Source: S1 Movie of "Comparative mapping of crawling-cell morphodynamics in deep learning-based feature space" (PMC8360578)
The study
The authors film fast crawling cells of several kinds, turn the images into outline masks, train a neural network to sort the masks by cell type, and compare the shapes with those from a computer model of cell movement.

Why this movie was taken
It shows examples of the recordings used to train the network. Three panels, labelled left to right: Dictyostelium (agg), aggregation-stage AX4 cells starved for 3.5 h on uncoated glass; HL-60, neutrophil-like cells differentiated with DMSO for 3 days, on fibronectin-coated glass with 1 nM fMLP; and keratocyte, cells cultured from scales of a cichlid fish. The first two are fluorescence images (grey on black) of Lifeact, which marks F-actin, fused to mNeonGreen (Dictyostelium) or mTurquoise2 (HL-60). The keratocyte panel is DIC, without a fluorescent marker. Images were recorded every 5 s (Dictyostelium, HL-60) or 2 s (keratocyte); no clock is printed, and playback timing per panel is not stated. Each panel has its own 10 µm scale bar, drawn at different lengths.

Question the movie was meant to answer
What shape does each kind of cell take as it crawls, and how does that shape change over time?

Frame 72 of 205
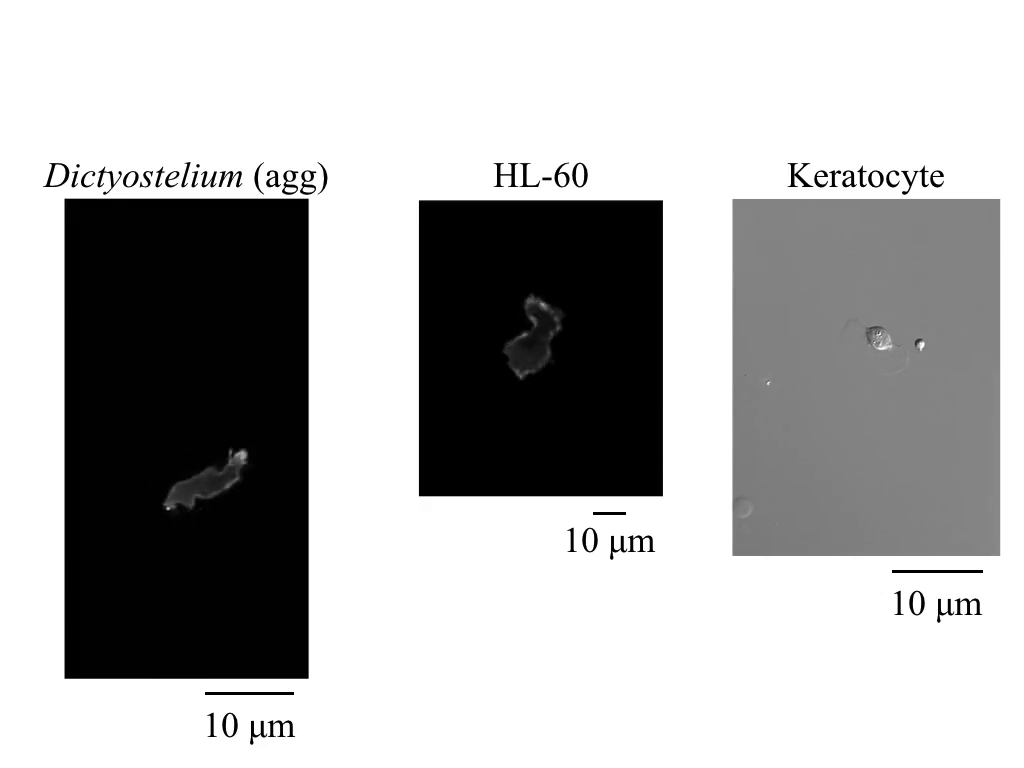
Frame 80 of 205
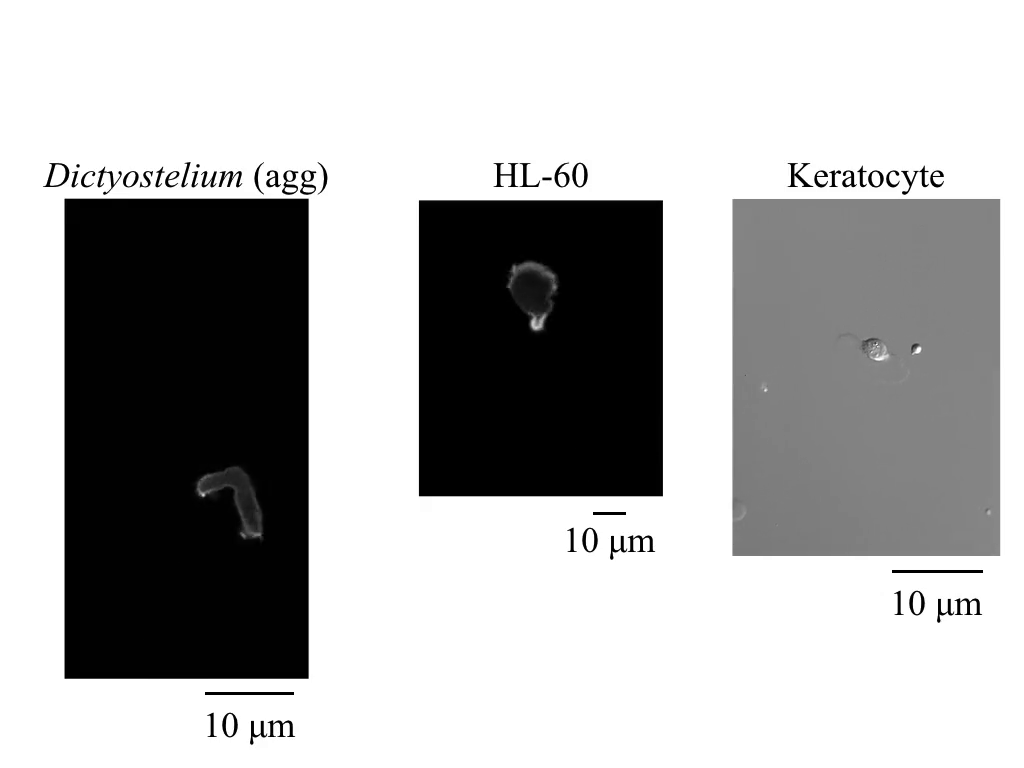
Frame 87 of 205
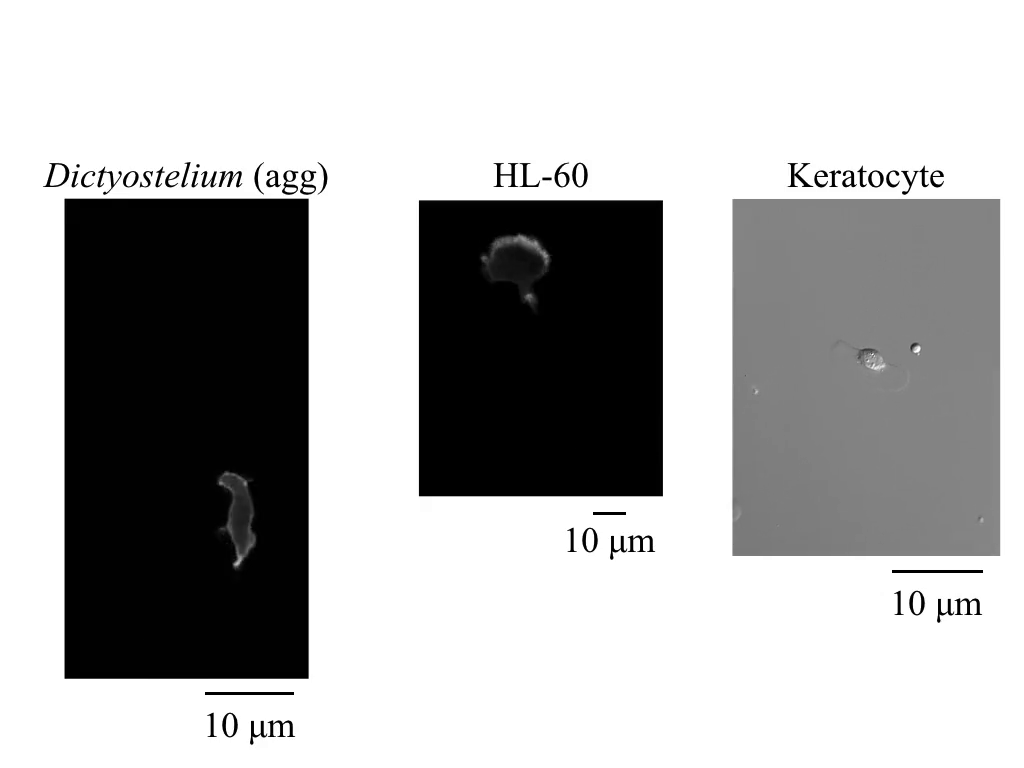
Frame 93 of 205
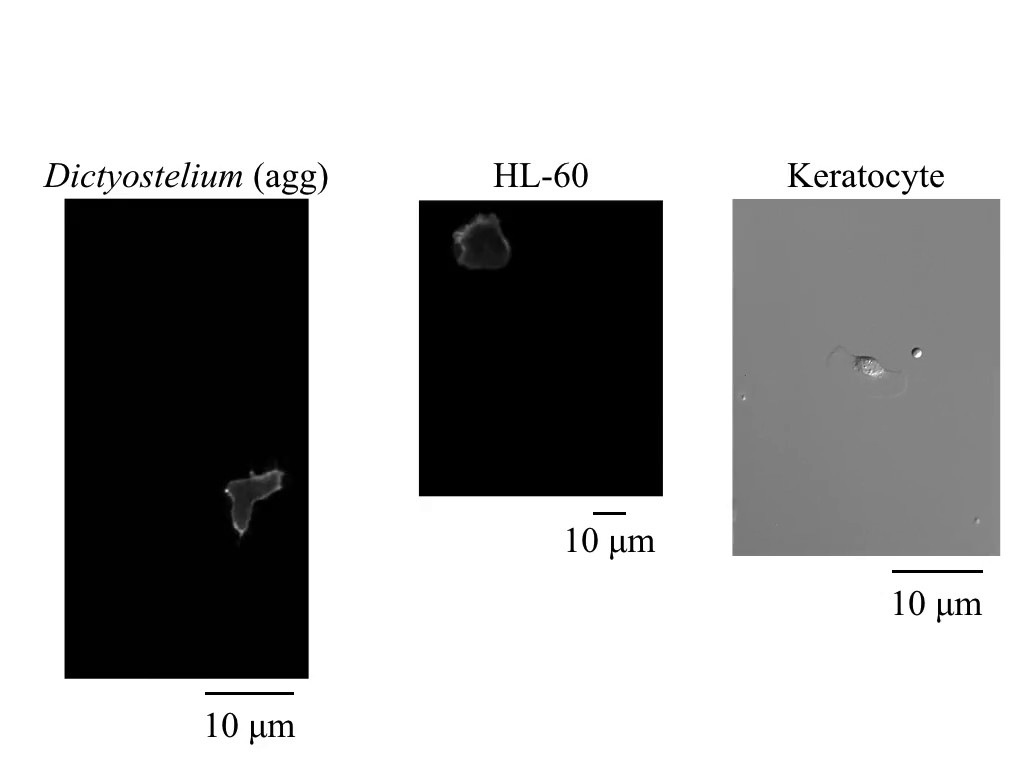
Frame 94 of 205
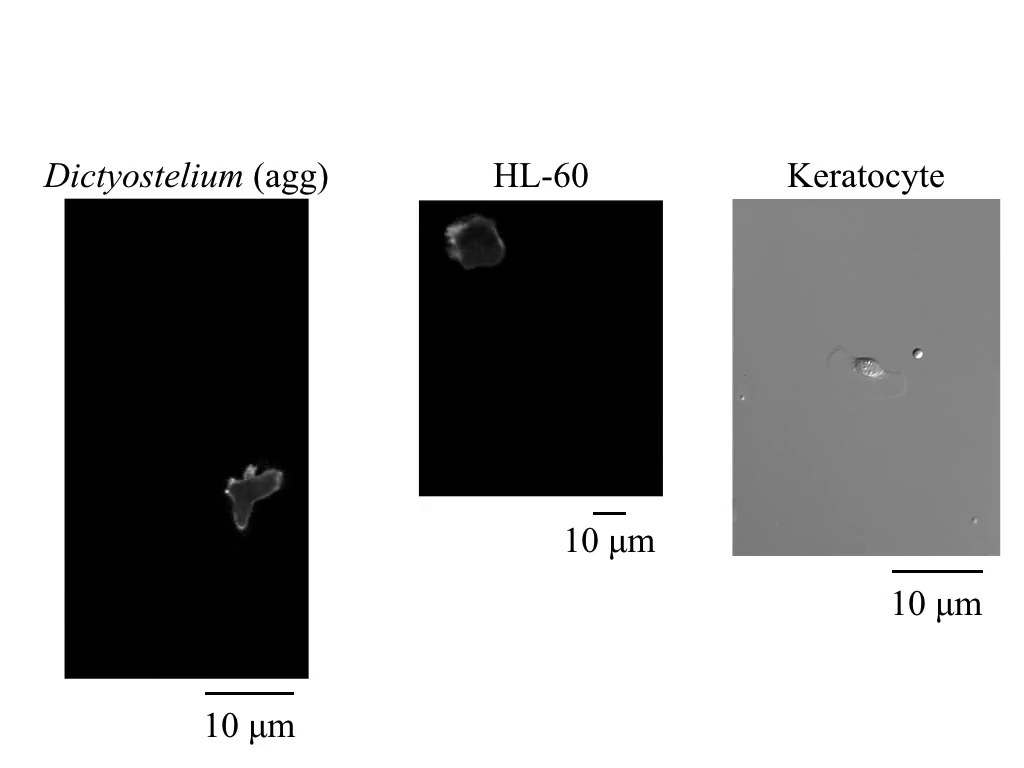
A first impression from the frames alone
Faint, apparently detached Lifeact patches appear where arms soon come into view. Seen: faint haze lies just beyond one end at 70, where a bright ragged head appears by 72. A faint patch lies beyond the flared tip at 132, and a brighter one, apparently separate, lies there at 133 before an arm occupies that area by 138. Faint spots also lie near one end at 197, close to where an arm reaches at 203. Known: Dictyostelium pseudopods can extend above the substrate before touching it. Inference: some apparently sudden arms may be raised, out-of-focus projections that land and attach, so two-dimensional outlines would miss their early growth. Not every patch is followed by an arm (162-168).

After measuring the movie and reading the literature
Faint tip glow precedes some arms
In one crawling amoeba a dim glow lay beyond the cell edge one frame before 24 of 118 sudden arm advances, more than chance, but most advances had no such glow and most dim patches never became arms, and nothing in the movie shows whether arms are raised and then land.

Whether these arms are raised and land cannot be tested here: there is one focal plane and no contact image. What can be tested is whether dim signal beyond the tips foretells arms.

The dim signal is real. Background never exceeds 2 grey levels and the patches reach 10-40. At frame 70 a patch half as bright as the cell interior lies on ground the cell had not covered, and the cell fills 99% of it within four frames. The other examples are weaker. The bright patch at 133 stays joined to the cell until the threshold nears ordinary interior brightness, and the patch at 132 is joined by a faint bridge. The spots at 197 are mostly never entered.

Across the film, haze lay one frame ahead of 24 of 118 abrupt advances, against about 5 expected from same-size patches elsewhere round the cell; two frames ahead it had almost gone. The excess holds at three thresholds. Yet about half the advances came out of true background, and of 105 patches 27 became cell, 18 lay on ground just vacated (6 are in both groups) and 66 were neither.

The second aggregation-stage cell, in S6, repeats the excess more weakly: 14 of 176 advances against 3 expected. The forward direction is not secure. Vanishing arms also leave haze, 2 of 27 in S1 and, at the lowest threshold, 12 of 74 in S6, as often there as advances are preceded by it. Haze therefore marks moving ends, with growth favoured in the patch-level tests but not in every test.

Frame blending is unlikely, since haze does not generally copy the next frame's arm, and edge focus is steady. Thin protruding actin, raised actin or both remain. Arm-forming patches were no blurrier than others, so there is no positive sign of height, though compression blunts that test.

The paper does not discuss the patches; Figures 1, 3, 4 and 5 and the passages of S1 Text returned by keyword do not show them. The biology is in print: most, not all, pseudopods of this amoeba contact the substrate and then expand (PMC3212573), cells at this stage touch the glass over under a tenth of their surface (PMC9197732), and the need for three-dimensional analysis was argued in 2003 (PMC5974884).

What is new is only a count from two cells and a caution that outlines may register a minority of arms a frame late. A z-stack with interference reflection would decide the rest.

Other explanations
(1) Raised, out-of-focus arms that land. For: the haze at 70 is dim, broad, then becomes a bright ragged head; cells at this stage touch the glass over <10% of their surface; ~75% of pseudopods make contact with the support. Against: 18 patches that became arms were no blurrier than 58 that did not, or than the cell edge (gradient/peak 0.230, 0.232, 0.245), though compression weakens this test. ~45%, overlapping with the best explanation.
(2) Thin in-focus lamellae or filopods. For: edge-like sharpness; finger shapes at 5, 107-112, 188-190. Against: the haze at 70 looks structureless. ~40%.
(3) Retracting ends and left-behind material. For: 18 of 105 patches on just-vacated ground, 12 of these only so; bright dots beside the rear at 42-52; haze after vanishings. Against: does not explain next-frame advance. Accounts for about 12 of 105 patches.
(4) Codec or frame blending. For: compressed file, block-like haze at 20, one-frame lead. Against: haze-to-next-frame pixel correlations scatter from -0.39 to 0.68, most near zero; other newly covered and just-vacated ground in those frames is mostly near background, though a few small areas reach 7-13; S6, where each frame is stored twice almost unchanged, shows it too. ~5%.
(5) Whole-frame defocus. Against: edge sharpness steady at the named frames, 0.227-0.256. ~2%.

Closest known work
Nearest: PMC3212573 (opened). In wild-type Dictyostelium on a solid support ~75% of pseudopods make contact with the substrate, followed by outward expansion; 5-10% of cells are attached by the tail with the rest moving freely. Same: pseudopods can be off the substrate, not all attach. Differs: no faint Lifeact precursor counted, no effect on outlines.
PMC9197732 (opened): aggregation-competent cells migrate with a footprint under 10% of the cell surface, citing Wessels 1994 and Weber 1995; Wessels 1994 on three-dimensional pseudopod formation was not returned by search and not read.
PMC5974884 (opened, abstract only): pseudopod extension has an important 3D component; 3D analysis is essential in some cases.
PMC4172474 (opened at keywords; abstract): adhesion falls at least 10-fold in the first 6 h of development; nothing on raised pseudopods in the passages returned.
PMC7425996 (opened at keywords): adhesion-stimulated Scar phosphorylation; different question. PMC5614560 (not opened): light-sheet HL-60 pseudopods.
Left as new: only the counts of faint precursors in S1 and S6.

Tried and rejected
Checks are invalid for segmentation (crop included the panel title); repeated in checks. The candidate list in a check is inflated by dim cell interior and was not used. Negative or contrary results: mean intensity before arms against after vanishings, Mann-Whitney p = 0.37; medians of arm intensity near the ring control (1.8 against mean 1.85; S6 2.23 against 2.53), because most arms have no haze; time reversal not significant in S1 (p = 0.17) and absent in S6 at level 10 (25 of 176 forward, 12 of 74 backward); past occupancy also above control in S1; sharpness did not separate arm-forming patches. Searches did not return the 1994 paper.

